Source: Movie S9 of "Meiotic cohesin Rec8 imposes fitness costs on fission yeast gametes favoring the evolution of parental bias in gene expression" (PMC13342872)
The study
The authors mate the two gamete types of the fission yeast Schizosaccharomyces pombe, P (h+) and M (h-), which pair and fuse into a zygote that goes through meiosis and forms spores. They test what meiotic cohesin subunits, including Rec8 and Rec11, do in gametes and zygotes.

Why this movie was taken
It compares matings between two wild-type parents (top row, h- rec11+ with h+ rec11+) and two parents lacking rec11 (bottom row, h- rec11Δ with h+ rec11Δ). Left: brightfield (gray). Right: ParBc3-eGFP (green), which is recruited to parSc3 inserted at the rec6 locus, about 4 kb from the centromere of chromosome II, so dots mark that locus. Both parents carry the label. Yellow dashed lines outline cells of interest; the caption does not explain them. The printed clock (hr:min) runs from 00:00 to 06:50 in the usable frames; the frame interval is not stated. Scale bars 2 µm.

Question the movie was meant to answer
How are the labelled rec6 loci distributed during meiosis I in zygotes with and without Rec11?

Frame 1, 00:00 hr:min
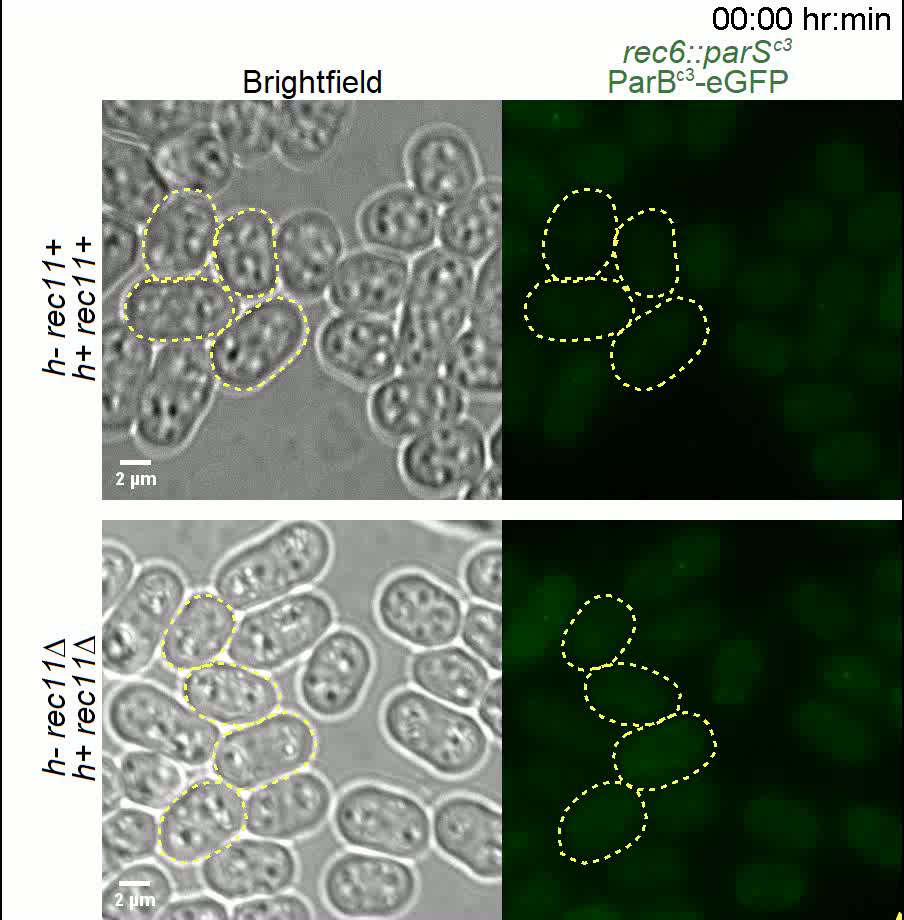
Fission yeast cells of opposite mating type, P and M, leave the mitotic cycle when nitrogen runs out, arrest mainly in G1, exchange pheromones and fuse. In the zygote the two haploid nuclei join, the DNA replicates, and the homologs pair and recombine. Meiosis I then normally sends homologs to opposite poles while sister centromeres stay together; meiosis II separates the sisters, and four spores form. Other work places Rec8 with Psc3 mainly around centromeres and Rec8 with Rec11 along the arms, where Rec11 supports the recombination that links homologs. Without Rec11, chromosome II homologs may therefore missegregate. ParB-eGFP bound near that centromere tests this, since both homologs are marked: a balanced division should give each meiosis I nucleus label, while nondisjunction could leave one without. With both parents labelled, though, equal label alone cannot distinguish homolog separation from sister separation.

At present both crosses are still at the gamete stage. The outlined cells are short, separate and rounded, touching neighbours with walls intact, and probably form two prospective pairs per cross. Their ParB-eGFP is weak and diffuse without a clear locus dot, although faint dots in some neighbours show that the protein can bind parS. No rec11Δ defect is evident yet.

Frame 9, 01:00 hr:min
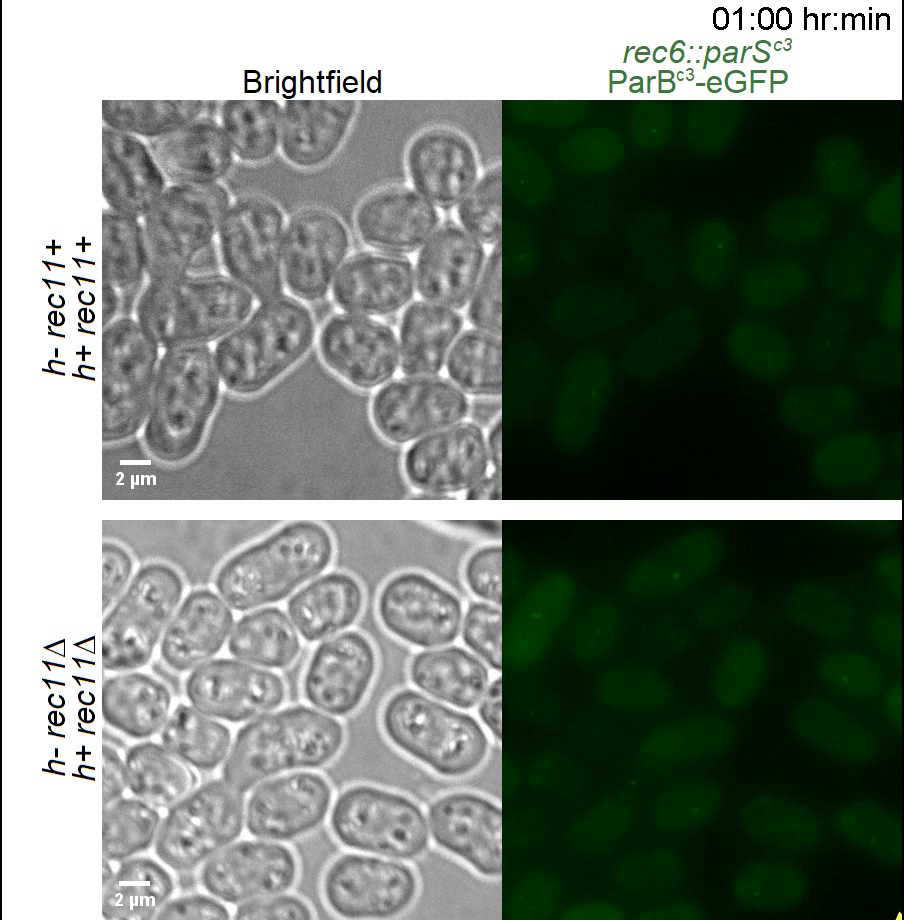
The gametes are moving from simple contact to committed mating. In fission yeast, pheromone signalling steers growth toward the partner, and the walls are then digested where the tips meet. In the wild-type cross, both prospective pairs now join through broad necks, and the bright line between partners has largely faded. In the rec11Δ cross, the lower pair has formed a similar neck, while the upper two cells still look rounded and separate. The necks suggest wall remodelling or early fusion, but brightfield alone cannot show that the cytoplasms have merged. One slower pair is probably ordinary mating asynchrony, since the other rec11Δ pair progresses.

In the lower rec11Δ pair, one gamete brings its rec6 locus to the mating site. Its ParB-eGFP dot is clear inside the cell at 00:30–00:40, then travels nearly 4 µm to the neck by 01:00, probably because the nucleus is moving toward the partner ahead of nuclear fusion. The other mating cells remain mostly diffuse, so nuclear fusion cannot be read yet.

Some neighbours are still dividing: a long wild-type cell and at least two long rec11Δ cells have each become two short cells, probably the last divisions that starvation induces before G1 arrest.

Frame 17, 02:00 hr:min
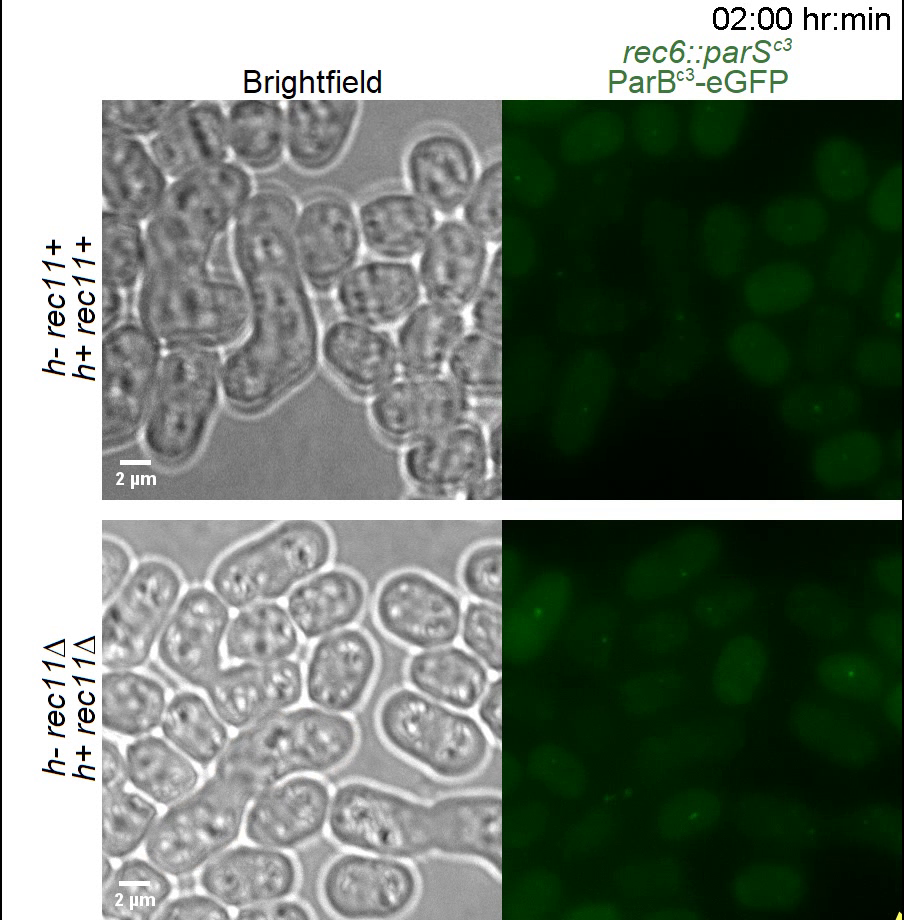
Cell fusion has now produced zygotes in both crosses. The two wild-type pairs, narrow-waisted at first, have remodelled into continuous bent cells, and the necks widened most clearly in the first half of the interval. In the rec11Δ cross, the lower pair is likewise one long cell. The upper pair, still separate at 01:50, has only just joined into a bent zygote, and another pair to its lower right has formed a broad bridge. The earlier lag therefore looks like mating asynchrony, and Rec11 is evidently dispensable for fusion.

ParB-eGFP now marks discrete loci. In the lower rec11Δ zygote, two dots lie about 1 µm apart at the neck already by 01:20, where the authors point to them, and two groups stay within a few micrometres of each other through 02:00. They are probably the two parental rec6 loci brought together as the nuclei meet; one looks stretched at 02:00, so it may already hold more than one copy. Each wild-type zygote shows one faint dot, which could be overlapping homologs or one locus out of focus. Without a nuclear marker, nuclear fusion remains inferred. These zygotes are probably entering replication and meiotic prophase, when horsetail movements help homologs pair; no meiosis I separation is visible yet.

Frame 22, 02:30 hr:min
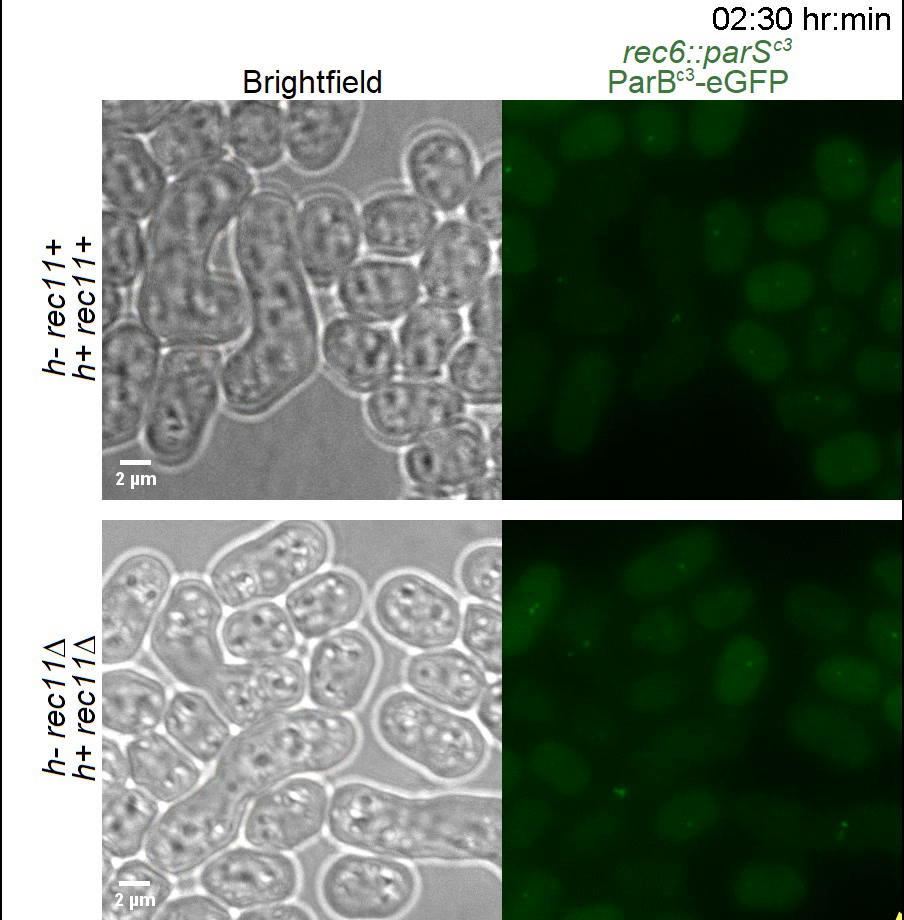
The zygotes are probably in meiotic prophase, with the rec6 loci moving apart and together near the cell middle and not yet segregating to opposite poles. Early in the interval, the authors' arrowheads mark two positions in each wild-type zygote but four in the lower rec11Δ zygote. If these are real loci, two would fit two homologs with sisters together, while four would fit replicated homologs with resolved sisters. ParB-eGFP is faint, and not every marked dot is distinct.

By 02:30 the rec11Δ loci have regrouped into one bright, compact cluster by the former neck, so the spread was transient. That suggests locally loosened cohesion or nuclear movement, but one zygote cannot establish a Rec11 requirement.

Two other rec11Δ zygotes now show paired dots, and the lower right one has widened its waisted bridge into a smooth tube. The wild-type dots remain faint and near mid-cell.

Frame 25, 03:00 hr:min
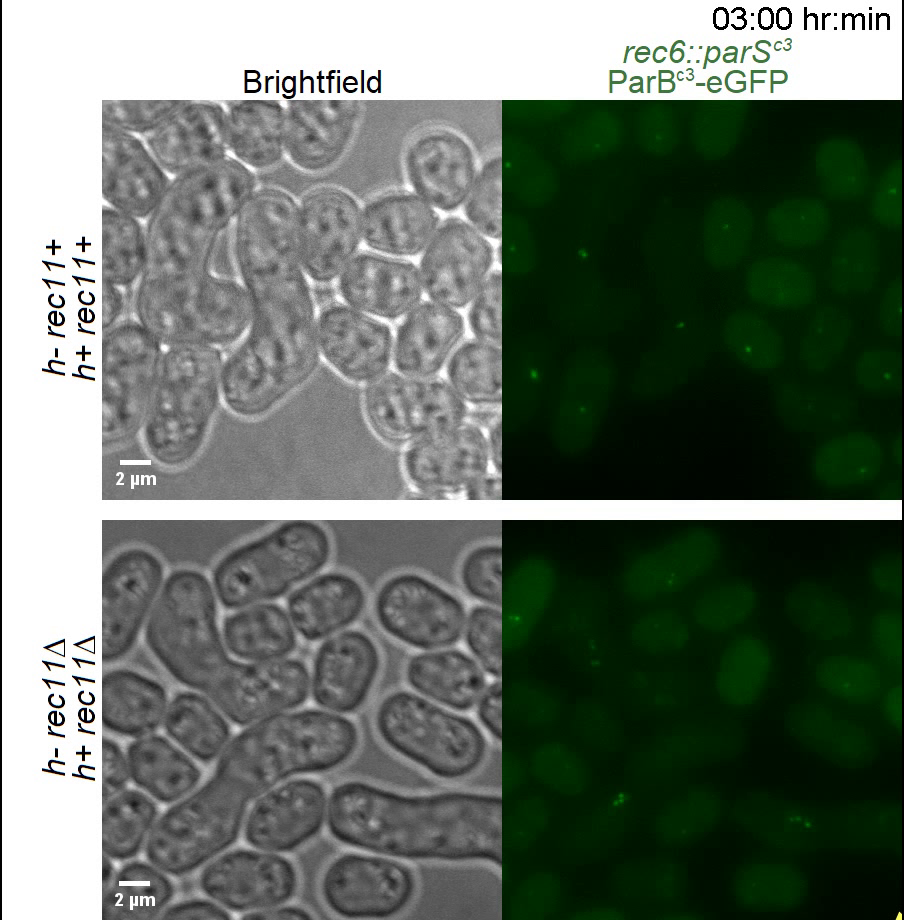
The zygotes are probably still in meiotic prophase, with the nucleus carrying the rec6 loci back and forth near the cell middle. In both wild-type zygotes, ParB-eGFP stays essentially one compact dot that shifts by roughly 1–2 µm and reverses direction, as expected for horsetail movement, although ten-minute sampling is too coarse to trace it. A single dot suggests that homologous loci lie close together with sisters unresolved, though overlap or a locus out of focus could also hide dots.

The rec11Δ loci stay more dispersed. The lower zygote's cluster opens into two close dots, then into three by 03:00, while the lower-right zygote's group travels about 3 µm toward its uncropped end and resolves into three. The upper zygote keeps separated dots. This makes the earlier spread harder to dismiss as one zygote's quirk: Rec11 loss probably weakens homolog pairing, sister cohesion or both near this locus. Three dots are more than two homologs with closed sisters would give. Other work finds that sister centromeres stay connected until meiosis II without Rec11 (PMC4439085), and in a companion movie that labels one parent's rec6 only, a rec11Δ zygote mostly shows one dot that briefly opens into two. So separated homologs plus brief sister opening is a likely mix, but here identical labels cannot prove it. No zygote shows poleward meiosis I segregation.

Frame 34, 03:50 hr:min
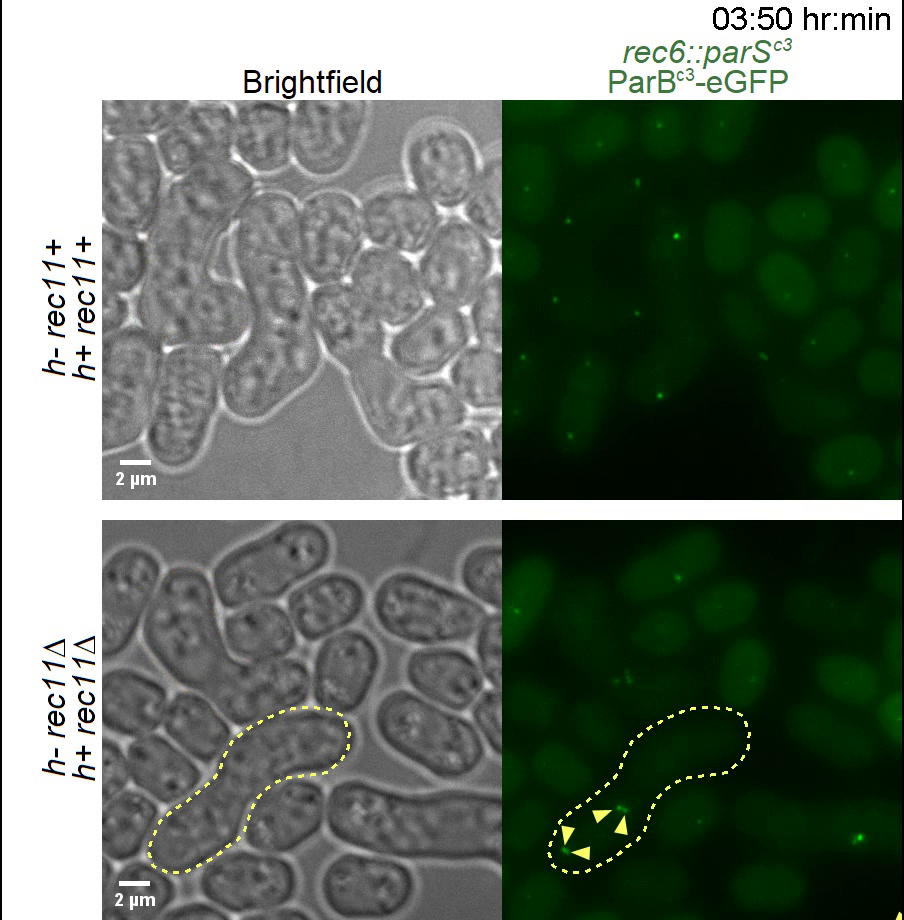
Wild-type zygotes have now segregated the rec6 loci evenly, and the lower rec11Δ zygote has also divided them. In the left wild-type zygote, ParB-eGFP goes from two marks 1 µm apart at 03:10 to groups 10 µm apart at 03:20, so anaphase I fell largely within one ten-minute step. Each group is a close pair at 03:40, and by 03:50 the pairs have opened to about 5 µm, which fits meiosis II separating sisters. The right zygote follows later: its two dots are 1.5 µm apart at 03:30, 5.6 µm at 03:40 and 10 µm at 03:50, as expected when homologs go to opposite poles with sisters together.

In the lower rec11Δ zygote, the whole cluster jumped about 4 µm into one half of the cell between 03:10 and 03:20, leaving no visible dot behind. It was four closely spaced marks at 03:30 and had split by 03:40 into two groups nearly 5 µm apart, two marks in each. The split could be an off-centre anaphase I with an even 2:2 outcome. Alternatively, the jump was anaphase I, with all four loci drawn to one pole, and the split was meiosis II; its 5 µm spacing matches wild-type meiosis II better than the 10 µm of meiosis I. The jump could also be horsetail movement, so this stays open. The upper zygote keeps four clustered dots and the lower-right cluster has swung back along its cell, so both are probably still before anaphase I.

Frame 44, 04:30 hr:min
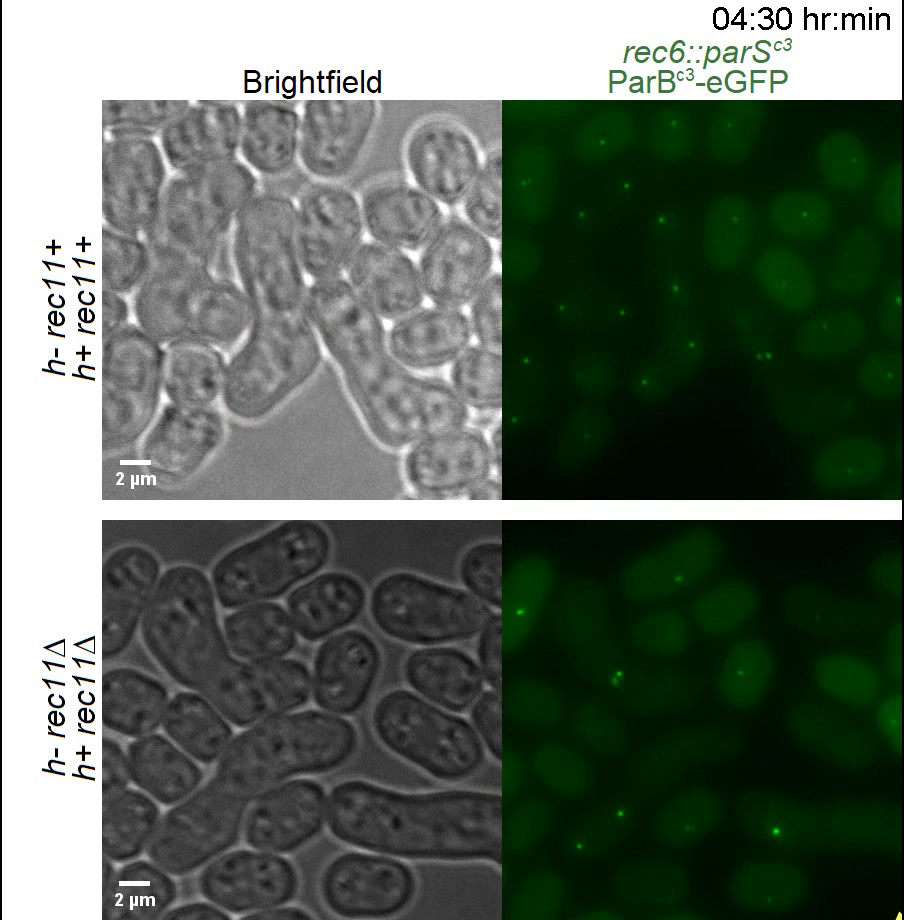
The wild-type zygotes have carried their rec6 loci through meiosis II, while two rec11Δ zygotes lag. In the right wild-type zygote, each polar ParB-eGFP dot opened into a close pair by 04:00, and four dots were strung along the cell by 04:10, about 5 µm apart within pairs. Sisters therefore travelled together through meiosis I and parted only afterward, as Rec8 protected near centromeres should ensure. The left zygote keeps four dots, now about 3–4 µm apart within pairs instead of 5 µm, probably because its meiosis II spindles have disassembled.

In the lower rec11Δ zygote, each separated group has condensed to one dot, about 3 µm apart, both still in one half of the zygote. Wild-type loci parted again within about 30 minutes of meiosis I, yet these two groups have made no further division in the 50 minutes since they separated. They are therefore more likely the two meiosis II products of a nucleus that had taken all four loci than two paused meiosis I nuclei, although a delay is still possible. The upper zygote's cluster has tightened, probably still before anaphase I. The lower-right zygote's loci opened to two dots 2 µm apart at 04:10, then appeared as one group some 6 µm away near the uncropped end at 04:20. This could be nuclear movement, or meiosis I with other loci carried beyond the cropped end.

A wild-type neighbour divided mitotically, its two separated dots preceding two daughter cells.

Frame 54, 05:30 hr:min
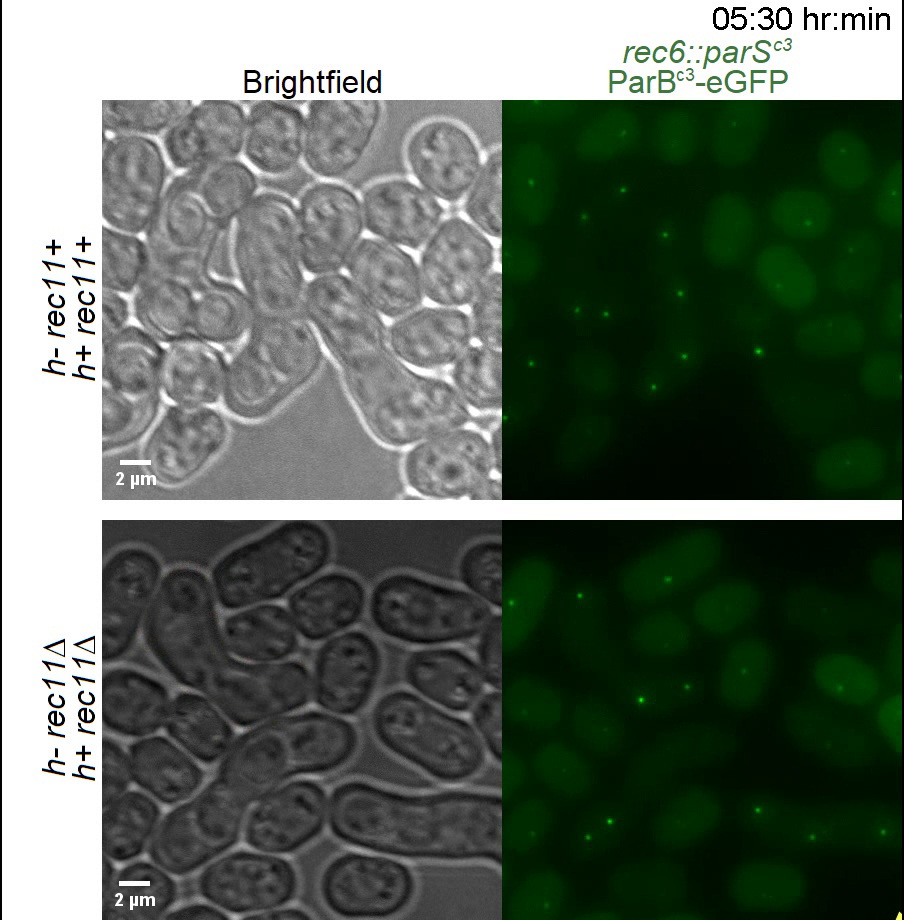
The upper rec11Δ zygote has missegregated chromosome II. Its tight cluster broke apart by 04:40, when ParB-eGFP marks one rec6 locus in one arm of the bent cell and a bright group in the other; by 05:00 that group resolves into three. One homolog's sisters therefore probably separated in meiosis I while the other's stayed together. By 05:10 the three had split two to one, probably in meiosis II, about 30 minutes after the first split, as in wild type. The lone chromatid had no sister to part from, so one nucleus should lack the chromosome. Sister cohesion or co-orientation may have failed here. Missing chiasmata alone also let sisters attach to opposite poles, but in rec12Δ cells Sgo1 normally keeps them from separating (PMC8061696), so the outcome is unusual if cohesion was intact.

The lower rec11Δ zygote is forming spore-like compartments in both halves, yet its two dots stay in one half. All four loci therefore probably entered one nucleus at meiosis I, leaving the other without chromosome II, although out-of-focus loci remain possible.

The lower-right zygote shows three spread dots from 04:50, two of them about 5 µm apart, the wild-type meiosis II spacing; its cropped end leaves the count and the stage uncertain. In contrast, the left wild-type zygote has formed four rounded spores by 05:10, each with one dot; the wild-type row does not change after that.

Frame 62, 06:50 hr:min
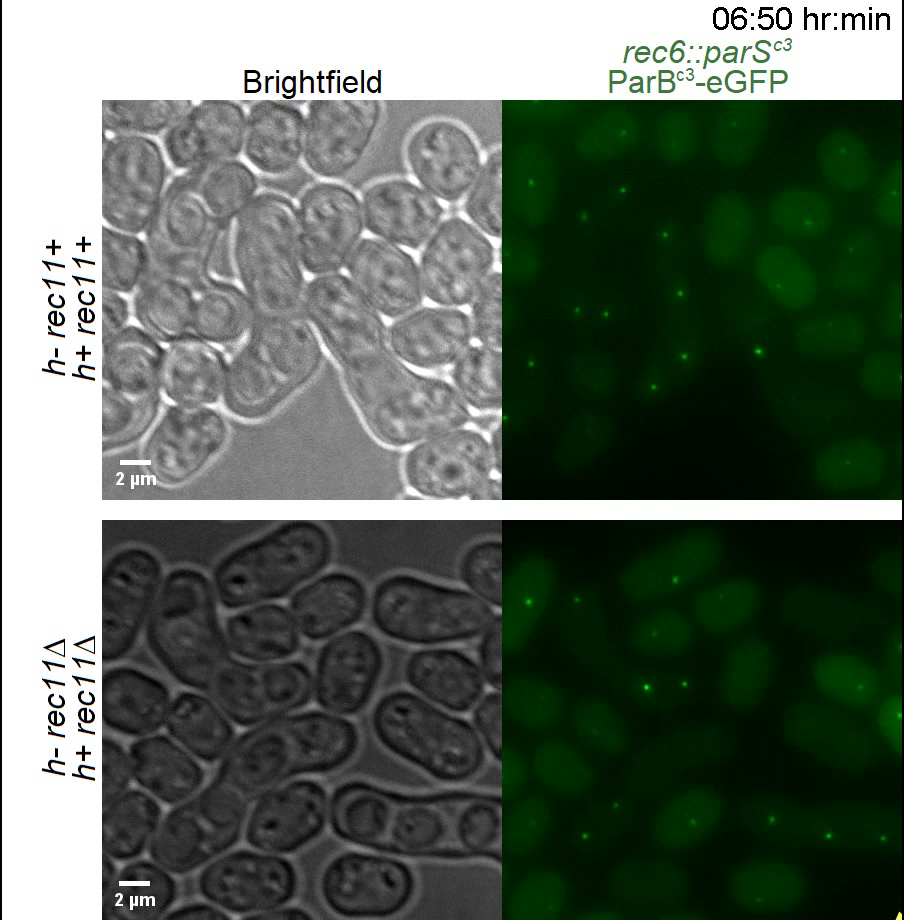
The rec11Δ zygotes are now packaging their meiotic products into spores despite unequal chromosome II segregation. In fission yeast, forespore membranes enclose the meiosis II nuclei and spore walls then form around them, and here this evidently goes ahead without Rec11. The lower zygote's two ParB-eGFP dots lie in separate spores in one half, while the rounded compartments in the other half show none. This supports complete nondisjunction, probably leaving two spores without chromosome II, although loci could be out of focus.

In the upper zygote, two spores round up in one half with one dot each, the brighter perhaps holding two overlapping loci. The other half keeps a single dot, consistent with the earlier 3:1 division. The lower-right zygote has one dot in each of three visible spores, so it may have segregated evenly; its cropped end could hold a fourth.

The wild-type row is unchanged down to its cytoplasmic granules, probably a held last frame, so it says nothing about later spore maturation.

